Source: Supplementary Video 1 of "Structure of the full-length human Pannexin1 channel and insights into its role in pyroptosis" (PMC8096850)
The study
The authors solve the structure of PANX1, a large-pore membrane channel, and test what it does in human macrophages by lowering its level with shRNA or overexpressing normal and mutant forms.

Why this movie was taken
It is one of three movies (S1-S3) of the control condition, to be compared with two PANX1 knock-down lines (S4-S9). The cells are macrophages derived from the human THP-1 monocytic line with PMA and carry a scrambled shRNA. They were given E. coli bioparticles. Grey is the transmitted-light (phase-contrast) image; red is probably the pHrodo red label on the bioparticles, a dye that brightens in acidic surroundings. Whether R848 was also added is not stated. One panel, IncuCyte S3, 10x objective. The legend says imaging started 10 h after phagocytosis, one image per hour for 3 days; the printed clock runs from 0d 0h 0m to 2d 23h 30m. No scale is given.

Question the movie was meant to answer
How do control macrophages look and behave over about three days after taking up E. coli bioparticles?

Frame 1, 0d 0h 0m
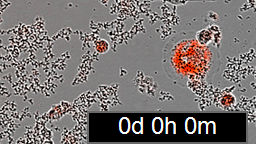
These are human macrophages, made by driving THP-1 monocytes with PMA into an adherent, phagocytic state, and feeding on killed E. coli. A macrophage normally binds a particle, wraps it in actin-driven membrane and seals it into a phagosome, which proton pumps acidify as it fuses with lysosomes. If the label is pHrodo, its signal reports that acidification, so particles outside cells should stay dim. PANX1, a large-pore channel that in other work releases ATP and other small molecules, should be near normal here because the shRNA is scrambled; this movie sets the baseline for the knock-downs.

About 10 h after feeding, by the legend, uptake is well under way but very uneven. One very large macrophage has spread a thin, clear lamella around a body packed with brightly labelled cargo, so it has probably acidified many particles; its size suggests polyploidy or cell fusion, though no nuclei can be counted. Small rounded cells beside the clumps, and one elongated cell, carry less signal. Most of the dark granular material is nearly unlabelled and is probably bioparticles still outside cells, leaving abundant food. Some clumps, such as the faintly labelled one near the giant cell, may hide thin macrophages. Whether the rounded cells are loosely attached or dying cannot be judged yet.

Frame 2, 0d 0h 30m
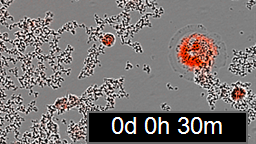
Not all of these macrophages are sitting still: within half an hour by the printed clock (the legend's hourly interval would halve any speed), loose food and at least one probable cell have left the ground around the giant macrophage. The faintly labelled clump beside it is gone, apart from a few particles, and most of the neighbouring clump has gone too. The first clump had a thin pale fringe, so it probably was a crawling macrophage that gathered particles and carried them off, which strengthens the earlier guess; its path was not captured, and drifting of loose aggregates remains possible.

The rounded cell and particles touching the giant's upper edge have also disappeared. They may have detached, migrated or been engulfed, but the giant shows no clear gain in size or signal, so engulfment is unproven. It keeps its broad lamella and acidified load. The labelled cell at the end of the adjoining particle chain has become less round and moved into the clump, suggesting a live, motile cell.

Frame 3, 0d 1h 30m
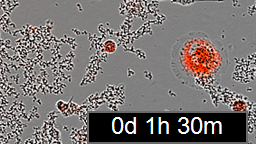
The giant macrophage has now settled into holding and sorting its load rather than spreading: once a whole-field shift is allowed for, its lamella covers nearly the same ground. Fine radial ribs along that rim suggest actin ruffling or folding, so it is probably still active. Its strongest label has shifted from one side toward the centre, as expected if acidified phagosomes are being carried inward along microtubules, though focus or particles overlying the cell could contribute. The particle chain touching it has thinned, which fits slow feeding but also pulling or loosening by neighbours.

The labelled cell at the far end of that chain has moved less than a cell width relative to fixed particles, further evidence that it is alive. The elongated cell has drawn up into a compact body, broken from particles on one side and bearing a thin spike, perhaps a retraction fibre. The rounded labelled cell stays in place, so it is probably attached, but its health remains uncertain.

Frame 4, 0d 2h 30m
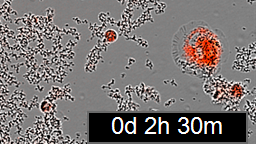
The giant macrophage may now be gathering fresh food as well as sorting its old load, while a thinner macrophage has probably carried particles across the open ground beside it. The giant's lamella stays in place, but unlabelled granules line a stretch of rim that was clear an hour ago: particles bound or just engulfed and not yet acidified, or a thin neighbour crawling along the rim, would look alike. Its brightest cargo now lies on the side opposite a separate labelled patch, so the phagosomes are redistributing, which weakens my earlier reading of steady inward transport.

Within the hour the end of the lower debris strand has broken up, and a compact, faintly labelled clump, about twice as wide as a small macrophage, sits on ground that was bare. It has the texture and pale edge of the clump that left the giant's side at the start, so a particle-laden macrophage, perhaps the same one, fits well; drift of torn debris is not excluded.

The small labelled macrophage has shifted toward the giant, and the loose chain has become a compact clump around it and a fainter dark body, possibly a second cell. The formerly elongated cell has lost its spike and, if correctly followed, crawled more than one cell width as a rounded body. The other rounded cell remains stationary.

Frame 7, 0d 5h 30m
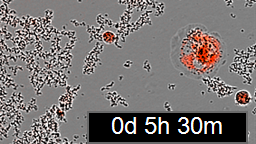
The giant macrophage is taking on particles and redistributing its load, and it has now separated from the neighbouring chain. The granules along its rim were gone within an hour, baring ribbed lamella, so brief contact or a passing neighbour is as likely as the engulfment I favoured. A loose particle strand then touched one side; a similar strand next appeared at another edge, and poorly labelled granules now sit at the cell body's margin. This fits capture and inward actin flow, although it may not be the same strand. The acidified cargo is less concentrated and surrounds two clear areas, one enlarging; these could be vacuoles or nuclei.

The small labelled macrophage left its clump, moving away from the giant, then rounded up with a bright halo, so the gathering was temporary. Rounding suggests weaker adhesion; death is not shown. The once-elongated cell stretched again and crawled along the debris. A whole granular clump also shifted and then left view, probably carried by a thin macrophage.

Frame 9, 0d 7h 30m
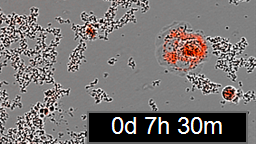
The giant macrophage probably acidified the particles it had just drawn in: granules that sat nearly unlabelled at one edge of its cell body now carry signal, which supports the earlier capture reading, although older phagosomes moving into that edge would look similar. One clear area has kept enlarging into a smooth oval edged by labelled cargo. Steady growth suits a vacuole formed by fusing compartments, swelling or macropinocytosis better than a nucleus, but a nucleus exposed by shifting cargo is not excluded. A broad particle strand joined the neighbouring debris and reached the giant's rim within an hour, then stayed there largely uneaten.

The rounded macrophage in the debris network lost its round outline, moved most of a cell width in one hour and about as far back in the next. It is alive, so its earlier stillness was only a pause. The haloed cell remains rounded, with particles now at its far side. The labelled cell in the lower debris is now flanked by several smooth, round, dark bodies larger than the particles, with granules scattered beyond them. This looks more like a cell breaking into fragments than like particles dispersing, though neither is proved.

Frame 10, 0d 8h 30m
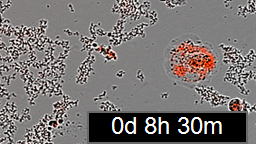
The labelled macrophage in the debris network has begun crawling again. Once another whole-field shift is allowed for, it has moved about one cell width into open ground on the giant's side, stretching from a compact body into an elongated one. It carries its acidified cargo with it, while the surrounding debris barely moves, so this is active migration rather than drift. A small dark body lies behind it and could be a shed particle cluster, a cell fragment or part of its tail.

The giant stays put and keeps its lamella, but its strongest label now lies more at one side of the body than at the centre, another sign that phagosomes move both ways. Its clear oval has stopped enlarging, which weakens my vacuole reading; a nucleus is again about as likely. The strand at its rim remains uneaten, so touching food does not ensure uptake. The haloed cell stays rounded. The lower labelled cell and its dark bodies persist without further breakup, leaving its fate open.

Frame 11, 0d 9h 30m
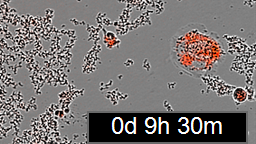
The small labelled macrophage in the debris network has broken off its crawl. Relative to the fixed particles its cargo has drawn back only about a quarter of a cell width, while the cell has gone from an elongated body to a compact one with a thin tail still joined to the debris. A rear that stays anchored while actomyosin shortens the cell would do this. The dark body behind it is no longer separate, and a smooth dark region now caps the labelled cargo, so it was more likely part of this cell, or a neighbour it has met, than a shed fragment.

The giant stays put. Its cargo is more evenly spread, with weaker hot spots, which fits phagosomes dispersing, although focus could dim them. A few unlabelled particles now project from its body toward the neighbouring clump, perhaps a fresh capture, and a sharper ridge along its lamella suggests ruffling or folding. The clear oval persists without growing. The haloed cell stays round and in place, still holding label, and the lower labelled cell shows no further breakup.

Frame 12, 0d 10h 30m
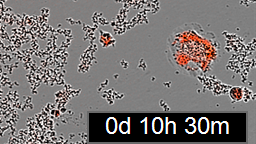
The giant macrophage is moving its acidified phagosomes outward again: label is stronger along the upper edge, one side and a lower lobe of the cell body, and thinner in the middle. Transport along microtubules in both directions would do this, though focus could contribute. Its lamella holds its ground. Labelled cargo no longer clearly closes off the outer side of the oval, which tells us little about whether it is a vacuole or a nucleus.

The particles projecting from the giant are gone, and the neighbouring clump has edged away from it and lost its link to the haloed cell's debris. The fresh capture I suggested is therefore doubtful. A loose particle has also appeared on open ground, and nearby clusters have turned with no visible cell touching them, so some food moves passively.

The small crawling macrophage has stayed put but become angular, its smooth cap less distinct, probably through renewed protrusion. The haloed cell stays round, its label now concentrated on one side. The lower labelled cell is unchanged.

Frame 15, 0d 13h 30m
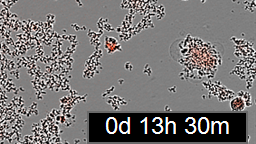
The giant macrophage is probably dying, most likely by a lytic route. Its label fell first: within an hour about half of it was lost, leaving bright stretches only along parts of the margin, and within two hours about three-quarters was gone, while granules stayed in place. Phagosomes losing their acidity through failing proton pumps or leaky membranes would do this. The ribbed lamella faded in the first of those hours. Smooth blisters then rose along the upper edge, and now thin, clear bubbles balloon from both sides of a dim, granular body. Water entering a cell whose membrane has come away from its actin cortex would do this. Necrosis, pyroptosis and late apoptosis can all look similar here; nothing shows which, or whether PANX1 is involved.

The small macrophage in the debris keeps its strong label, so a general loss of signal is unlikely, but it has stopped crawling and since 0d 11h 30m its outline changes no more than the debris around it. The haloed cell has dimmed too, but it briefly put out a point and shifted about half a cell width, so it is probably alive yet acidifying less. The lower labelled cell is little changed.

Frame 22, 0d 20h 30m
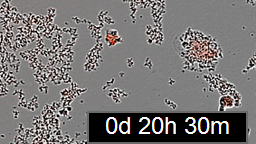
The giant macrophage is almost certainly dead, as its granular body keeps nearly the same outline for seven hours and the phagosomes no longer redistribute. The large balloons persisted for about two hours, then collapsed, leaving a small remnant on one side. Swollen membrane that tears or leaks would do this, which strengthens the lytic reading, though the route is still unknown. The dim central label proves little about acidity, because pHrodo may keep some signal at neutral pH. The corpse has neither dispersed nor been cleared.

The haloed macrophage is clearly alive: it repeatedly changes between round and irregular, and has moved about one cell width around its clump, now extending a process. The small strongly labelled macrophage retains its cargo's signal but stays on one spot with the same angular outline throughout, only its smooth cap changing contrast. Its phagosomes are probably still acidic, yet with no movement for seven hours it may be quiescent or already failing. The lower labelled cell lost its signal within the first few hours while dark bodies remained, which favours death, though a focus change is possible.

The clump beside the dead giant has largely left, and the upper one rearranged within an hour; hidden cells or passive drift could explain both.

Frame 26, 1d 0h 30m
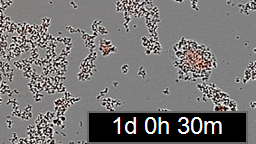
The small macrophage in the debris network is probably now failing as the giant did, though without ballooning. Its label falls by roughly half over the four hours while the giant's dim residual signal holds steady, so bleaching or a lamp change is unlikely. The smooth cap over its cargo also shrinks away, while its granular body keeps the same place and outline. Loss of phagosome acidity explains this best. The cell had already been motionless for many hours, so here stillness came well before dimming, unlike in the giant, which dimmed while it was still redistributing its cargo. A living cell with slowly failing acidification is not excluded.

The giant corpse keeps its outline and thin balloon remnant; nothing visibly clears it. The haloed macrophage drew in its process and became a smooth sphere, but is now partly hidden, so its state is uncertain. The debris is essentially uneaten, and the isolated clusters only turn in place, as loosely attached particles would, so little feeding is visible here.

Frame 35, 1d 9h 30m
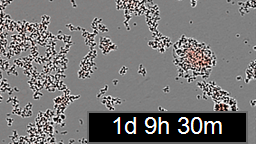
The small macrophage in the debris has probably died. Over nine hours its label falls to a trace while its granular body stays in place, neither crawling nor re-forming the smooth cap. Failed acid retention without dispersal of the cargo fits this best, though cell death is not directly shown. The steadier giant and the still strongly labelled haloed macrophage argue against general bleaching.

The giant remains an uncleared corpse, its central label fading only slowly and its balloon remnant fainter and narrower. The haloed macrophage, uncovered at about 1d 1h 30m, 1d 4h 30m and 1d 7h 30m, shows the same lobed, granular form each time instead of a smooth sphere and no longer moves around its clump. Its bright, compact cargo may still be acidic, but shrinkage would also concentrate the dye, so whether it is alive is now uncertain.

The clump hanging from the upper debris swings toward the giant, mostly within a few hours, and then stays beside it. With its upper end still attached and no cell visible, passive pivoting is more likely than feeding by the corpse, though a hidden macrophage could pull it.

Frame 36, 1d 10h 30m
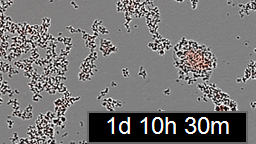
The macrophages show almost no activity over this hour, which supports the reading that the visible feeding has ended, though it does not prove every cell is dead. After a small whole-field shift is allowed for, the giant corpse keeps its granular outline, thin balloon remnant and central label. No cell visibly attacks or clears it, and its residual dye is not evidence of working proton pumps.

The clump beside the giant has stopped swinging and holds its position. A hidden macrophage would probably keep reshaping it, so this slightly favours passive pivoting, although one quiet hour is weak evidence. Meanwhile, isolated bioparticle clusters in the open turn or slide by less than their own width, in different directions and with no cell touching them, as loosely tethered particles would.

The small macrophage in the debris shows no recovery of shape or signal. The haloed macrophage still holds compact label but is more hidden, so its viability remains unresolved.

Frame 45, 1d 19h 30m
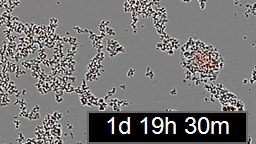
The visible macrophages still show no feeding, and the largest change is probably debris rearranging rather than a cell reviving. A weakly labelled clump holds its place until 1d 14h 30m. The smooth dark bodies at one end of it have sat there since the first hours and are probably the remains of the lower labelled cell. Then, within about two hours, the clump breaks from the lower pile and swings into the open, bridging the debris network and a loose particle cluster, where it settles. Because it turns largely as a unit, carrying the dark bodies with it, and stops on contact, passive pivoting fits best. A surviving macrophage hidden inside could also drag it, but no lamella appears and the label does not rise, so new acidification is not evident.

The giant corpse keeps its granular outline and a trace of balloon, while its central label fades slightly, perhaps by dye loss or bleaching. The haloed macrophage, uncovered several times, keeps the same lobed shape and position beside its clump. Lasting stillness after hours of shape change makes death more likely, although its compact label persists and dormancy is not excluded.

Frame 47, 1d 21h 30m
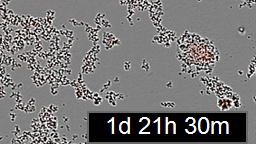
The visible macrophages remain inactive, with no sign of renewed feeding over these two hours. After a whole-field shift is allowed for, the giant corpse and the clumps around it keep their places, and the corpse's central label is essentially steady, so its remaining dye is being lost slowly, if at all. The haloed macrophage is uncovered again with the same lobed, granular body and compact label. Another period without protrusion or crawling adds modestly to the case for death, but cannot exclude dormancy or show whether its cargo is still acidic.

The clump that swung into the open stays nearly where it settled, without spreading or gaining label, which favours passive pivoting over a hidden macrophage pulling it. Near the giant, a tiny isolated speck becomes a larger haloed ring within the last hour. It is smaller than the haloed macrophage, so it is probably a particle lifting out of focus or floating debris, though a swelling cell fragment is possible.

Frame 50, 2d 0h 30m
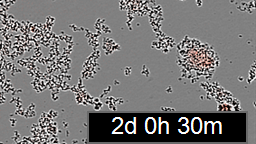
The macrophages in view stay inactive for these three hours, with none spreading, crawling or feeding. After a whole-field shift is allowed for, the giant corpse keeps its granular outline and the same pattern of central label. Its particles therefore remain packed together, neither transported within the cell nor removed by another macrophage, and the steady residual dye still says little about acidity. Nearby debris holds its arrangement, including the clump that swung out earlier, which again favours passive pivoting over a hidden living cell. Small isolated particles hardly move either, so they are probably now stuck to the substrate.

The haloed ring near the giant shrank back to a tiny speck in place within the first hour and stayed that way. That makes the swelling cell fragment I raised less likely; a particle briefly out of focus, or debris passing over it, fits better. The haloed macrophage is partly covered again; its visible part keeps its label, but its viability remains unresolved.

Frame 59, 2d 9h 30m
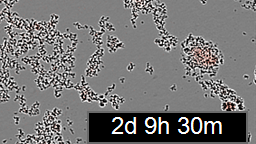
The macrophages show no renewed feeding or crawling over these nine hours, and the few things that move look like dead material and loose bioparticles shifting passively. The giant corpse keeps its granular outline and its central label fades only slightly if at all, so its particles are still being neither transported nor cleared.

Within about two hours in the middle of the interval, the near tip of the debris strand moves by a particle or two to touch, or almost touch, the corpse, and a small cluster in the open swings from lying flat to standing on end. Another isolated cluster turns at about the same time. Near-simultaneous movement at separate sites suggests a shared disturbance, such as fluid motion, more than hidden cells, though a macrophage within the strand is not excluded. My earlier view that isolated particles are stuck therefore does not hold for all of them.

The haloed macrophage, uncovered again, stays lobed, with compact label, at the strand's far end. Its stillness further favours death without proving it.

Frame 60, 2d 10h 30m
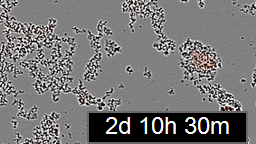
The macrophages show no renewed activity in this hour, and the only clear changes are again in loose bioparticles. Once a whole-field shift is allowed for, the giant corpse keeps its granular outline and nearly the same central label, and the strand beside it neither advances nor is pulled in. Stillness at that contact weakly favours the earlier idea that a passing disturbance, rather than a hidden macrophage, moved the strand.

In the open, one isolated cluster changes from an elongated to a compact, ring-like outline, and a smaller one below it turns and slides by less than its width. Their close neighbour barely moves, so these are probably particles pivoting on separate loose attachments, not cells feeding. A tiny speck also disappears, probably by detaching or leaving focus.

The haloed macrophage is now mostly hidden; its visible edge still carries label, but adds nothing about whether it is alive.

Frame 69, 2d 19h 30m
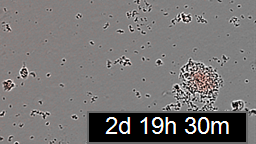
The macrophages did not clear this debris by feeding. Within the single hour after 2d 11h 30m nearly the whole network vanishes, even far from any visible cell, leaving scattered particles and then drifting pieces that resettle over the next hours. The paper's other control fields and the knock-down fields examined lose their loose debris in the same hour, so a shared mechanical disturbance, such as medium flow or plate handling, is much the best explanation. In those knock-down fields spread macrophages stay attached through it. The bared ground here shows none, so hidden spread cells are unlikely, although weakly attached ones could have been swept off. The small macrophage in the debris is gone too.

The giant corpse keeps its granular outline and central label. Its particles must be bound into a remnant still anchored to the substrate, and this anchorage does not mean it is alive. Loose material gathers along its lower edge, probably by settling.

Rounded, labelled bodies now appear, probably detached macrophages carrying cargo. Most change place or leave from hour to hour, as floating cells would; one with a thin, tether-like projection has kept its place since the ground was first bared, so it was probably anchored under the debris. Neither shows viability. The field has shifted, so the haloed macrophage's site is probably hidden and its fate remains unknown.

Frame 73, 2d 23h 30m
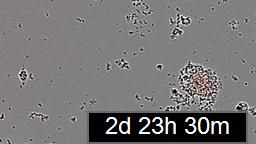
The macrophages end the three days with no visible feeding or clearance, while loose cells and particles still drift past those that are anchored. Labelled rounded bodies come and go within an hour: one leaves the tethered body's side, others appear in the open, and one touches the giant corpse's upper edge and is gone an hour later. A living phagocyte would probably spread or stay to engulf, so brief collision by floating, cargo-laden cells or fragments fits better.

The giant keeps its outline and central label, so its particles remain bound together, but residual pHrodo does not show acidity. The tethered body stays put and gains a few particles at its lower side, probably by passive sticking. A haloed sphere near the giant also stays, with changing internal contrast; rotation, swelling or life are all possible.

This control field therefore shows early uptake and probable acidification, then probable lytic death of the giant without clearance. With so few cells, it cannot show how typical that is or what PANX1 contributes.

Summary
These THP-1-derived macrophages bind E. coli bioparticles, enclose them in phagosomes and, if the label is pHrodo, brighten them by acidification. At the start, a giant macrophage held abundant labelled cargo within a broad lamella. Until about 0d 10h 30m it shifted phagosomes in both directions and probably captured a few more particles, while smaller cells crawled, rounded and spread again; one in the lower debris probably fragmented. Between 0d 10h 30m and 0d 13h 30m the giant lost most of its label, then its lamella, and ballooned, probably dying lytically. By 0d 20h 30m the balloons had mostly collapsed, leaving a granular body that kept its outline and was never visibly cleared. A small macrophage stopped moving at about 0d 10h 30m, lost most of its label only after 0d 20h 30m and probably died; the haloed one was motionless from about 1d 1h 30m, its fate unresolved. Later movement was mostly passive. In the hour after 2d 11h 30m most debris vanished, as it did in the other fields checked, so plate or medium handling is the likely cause; rounded labelled bodies then drifted through. PANX1's part in any of this is unseen here.

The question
Largely, for this field. Control macrophages carried probably acidified cargo and stayed motile for roughly the first 10–24 h, then became inactive and most dimmed; the giant probably died and remained uncleared, which agrees with the legend's "dying after engulfment". Frames 0d 0h 0m and 0d 7h 30m show the loaded, active state, 0d 13h 30m the ballooning, 0d 20h 30m to 1d 21h 30m the persistent corpse and declining small cells, and 2d 23h 30m the bared field. The two other control movies also show large labelled cells dimming within the first 17 h and leaving granular bodies. In the three knock-down movies examined, spread macrophages still held labelled cargo and had filled with vacuoles at the end of three days, so the control's dimming is not general bleaching. The first 10 h of uptake were not filmed, few cells are visible, no marker reports death, and the cause remains open.

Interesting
First, the giant lost about half its label within an hour and three-quarters within two, starting before it ballooned. Phagosome or lysosome leakage, or proton-pump failure, may precede rupture; in other cells, lysosome damage often precedes death (PMC10459729). I am moderately sure of the order, not the cause. Galectin-3 and a membrane-impermeant DNA dye, imaged every few minutes with caspase-1 or gasdermin D inhibition, would test it.

Second, the corpse still held discrete granules about 2.5 days later. Its cargo may have been poorly digested, with too few healthy neighbours to clear the body. I am confident that granules persist, but some may be stuck outside. Differential inside/outside labelling and adding fresh, labelled macrophages would separate these. Because PANX1 releases "find-me" nucleotides from apoptotic T cells (PMC5290276), clearance in the knock-downs is worth scoring.

Third, the giant left a strand at its rim largely uneaten a few hours before it failed. It may have been full or already declining, or the clump too large or firmly attached. I am unsure. Varying clump size and prior load would distinguish these.

